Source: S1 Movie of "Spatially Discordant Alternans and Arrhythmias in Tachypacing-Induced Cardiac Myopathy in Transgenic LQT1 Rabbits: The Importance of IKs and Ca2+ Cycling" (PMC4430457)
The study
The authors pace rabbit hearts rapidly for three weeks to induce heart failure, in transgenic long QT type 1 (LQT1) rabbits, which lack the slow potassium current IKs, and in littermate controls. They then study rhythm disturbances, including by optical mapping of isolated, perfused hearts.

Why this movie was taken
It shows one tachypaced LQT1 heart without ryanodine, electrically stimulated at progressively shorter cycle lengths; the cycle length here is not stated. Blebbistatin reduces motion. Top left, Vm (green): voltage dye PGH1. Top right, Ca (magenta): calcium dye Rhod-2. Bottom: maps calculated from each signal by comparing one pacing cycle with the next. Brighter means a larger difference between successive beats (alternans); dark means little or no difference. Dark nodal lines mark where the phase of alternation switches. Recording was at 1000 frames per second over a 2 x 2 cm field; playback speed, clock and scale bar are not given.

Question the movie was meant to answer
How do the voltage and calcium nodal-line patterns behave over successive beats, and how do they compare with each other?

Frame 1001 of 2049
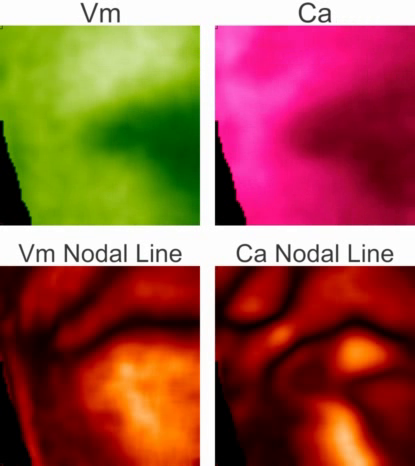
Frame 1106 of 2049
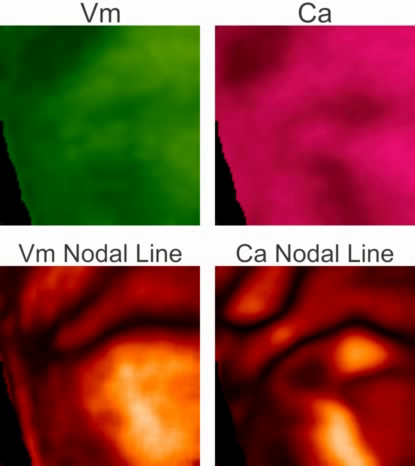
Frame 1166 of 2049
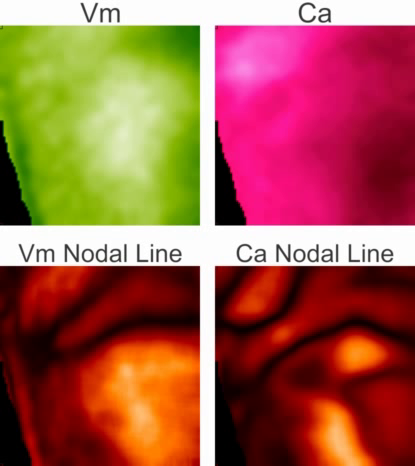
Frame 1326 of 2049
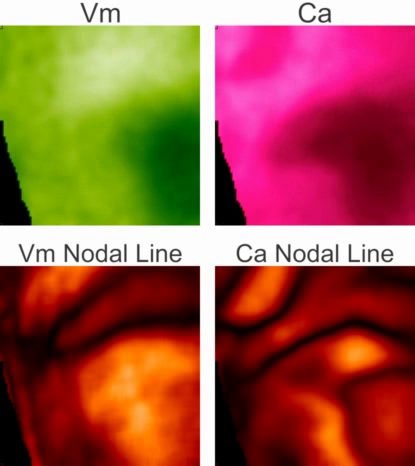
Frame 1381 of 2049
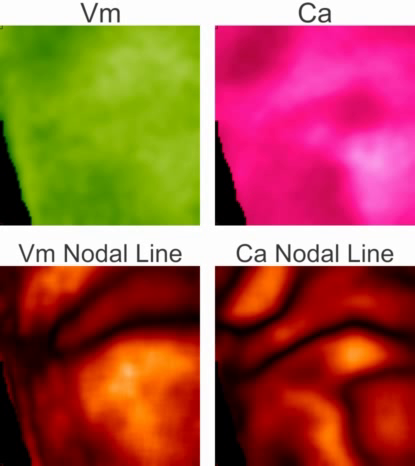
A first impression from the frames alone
Calcium-voltage coupling appears to change sign within one voltage-alternans domain. Seen: in the lower-central strip and far-central island, large calcium release goes with long action potentials. In the adjacent lower far muscle, large release goes with short ones (my notes: roughly 78-100 frames on strong-release beats against 108-121 on weak-release beats). Voltage alternates in the same phase across the calcium line separating them (1001, 1106, 1431, 1646, 1751). Known: calcium can lengthen the action potential through sodium-calcium exchange or shorten it by inactivating L-type current. Inference: either the coupling sign differs locally, or neighbours impose voltage phase through gap junctions while calcium phase is set locally. Activation time alone does not explain it, because the long action potentials there occur on the beats that fire earlier.

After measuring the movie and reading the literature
Calcium and voltage alternate out of step locally
In one patch of one failing rabbit heart, beats with large calcium release had short electrical pulses while the muscle next to it did the opposite; the movie cannot show why, but does not favour reversed wiring between calcium and voltage.

The limits come first. This is one heart and 12 beats, and the decisive tests (exchanger or L-type block, action-potential clamp, altered cell coupling) cannot be run on a movie. The test I could run for a local cause came out against it: once regular alternation is removed, action potential duration in the odd patch follows calcium in the neighbouring region about as well as its own.

The pattern itself is seen. Beneath the lower voltage arch, most muscle has long action potentials on large-release beats. In the lower far ventricle, about 45 mm2 cut by the field edge, large release accompanies short ones. Region medians move oppositely there on 11 of 11 beat pairs, and together on 11 of 11 in the in-step region; pixels were grouped by mean sign, so this shows persistence. Across the calcium line, mean APD difference stays at 39-42 frames while calcium reverses within about 2 mm. Crosstalk would tend to bring the signals into step (inference).

The first reader offered two causes: locally reversed coupling, or separately set voltage and calcium phases. I lean towards the second, at about 50%. Long action potentials follow longer diastolic intervals on both sides, so ordinary restitution can account for voltage phase. With alternation removed, larger release goes with longer action potentials in 1,075 of 1,130 patch pixels. But neighbouring pixels are not independent, the region-level test gives p 0.17, and short beats alone give r -0.25. Local positive coupling is therefore not shown, and reversal is not excluded.

Timing deserves more weight than the first reader gave it. Activation intervals alternate most in the patch, 138-153 against 167-179 frames, and the larger release follows the longer interval. The island has smaller delay alternation and in-step calcium, which argues against delay alone but leaves a threshold possible.

The source paper partly reports this. The movie belongs to Fig 7A, which marks a calcium line with no voltage partner; the text says such lines often appear alone. Fig 5A plots a lower-right patch with strong calcium alternation and fairly even voltage peaks. I found no explicit opposite-phase statement or coupling test. Supplement images could not be displayed.

The nearest paper opened, PMC5655020, shows concordant voltage with discordant calcium in normal rabbit heart at 170 ms. PMC3877395 predicts calcium regions trapped out of phase. PMC6933003 reports AP/calcium-discordant alternans in 4 of 20 control hearts. What remains new is a beat-resolved example in a failing LQT1 heart.

Verdict: observation confirmed, cause unresolved, a new case of a known kind.

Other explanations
1. Local sign reversal (calcium inactivating L-type current outweighs the exchanger), about 20%. For: the persistent opposition itself; parity-included regression -7.6; short-beat r -0.25. Against: 1,075 of 1,130 px positive once parity is removed. Not excluded.
2. Activation-interval forcing as the main cause, about 25%, and a likely contributor. For: delay alternation is largest in the patch (-13.9 versus -3.3 frames); intervals 138-153 before long and 167-179 before short action potentials; interval accounts for much lower-far calcium variance (R2 0.74; 0.34 with parity removed). Against: the island has delay alternation (-7.3) but in-step calcium (+0.34), though its delay is smaller; delay changes gradually across the line (-10.9 to -12.8) while calcium flips. A threshold near 11-12 frames would fit and is not excluded.
3. Crosstalk, drift or display scaling, under 3%. Crosstalk would favour in-step signals (inference); peak and amplitude both reverse.
4. Transient phase switching with calcium leading voltage, as the paper proposes: possible history (included in the remaining few per cent). Against: opposition lasts all 11 pairs. In pixels where calcium flipped, voltage settled first in 77% of one area, calcium first in 70% of another (threshold dependent).

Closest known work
Nearest: PMC5655020 (opened): normal rabbit hearts; at 170 ms voltage alternans concordant, calcium discordant. Same: calcium phase reverses inside one voltage domain. Differs: normal hearts, stacked steady state, calcium duration. What is left as new: a beat-resolved example in a failing LQT1 heart with local APD, diastolic interval and calcium measured together.
PMC3877395 (opened): positive-coupling model in which calcium regions can be 'trapped out-of-phase with the local APD'; voltage scale about 5 mm. Differs: theory.
PMC6933003 (opened): rabbit hearts; AP/Ca-discordant alternans in 4 of 20 control hearts and after NS5806 (always at the shortest captured cycle), concordant in the 2 of 5 hearts inducible with verapamil. Differs: drug effect; supports rival 1 as a real mechanism.
PMC3390356 (opened): imposed cycle-length oscillation gives transient electromechanical discordance; relevant to rival 2.
PMC7969788 (opened): review. PMC4920205: could not be opened.

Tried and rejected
Specificity of within-parity correlation: failed; the other region's calcium predicts lower-far APD about as well. Region-median test p 0.17; short beats alone -0.25. Inverted restitution, suggested by eye, rejected by measured intervals. Delay as sole cause: disfavoured by the island, not excluded. General calcium-before-voltage order: mixed. In the in-step control, within-parity correlation falls from 0.65 to 0.42 after detrending, and its region median from 0.78 to 0.31, so part of that positive control was trend. S2 cannot test the finding.

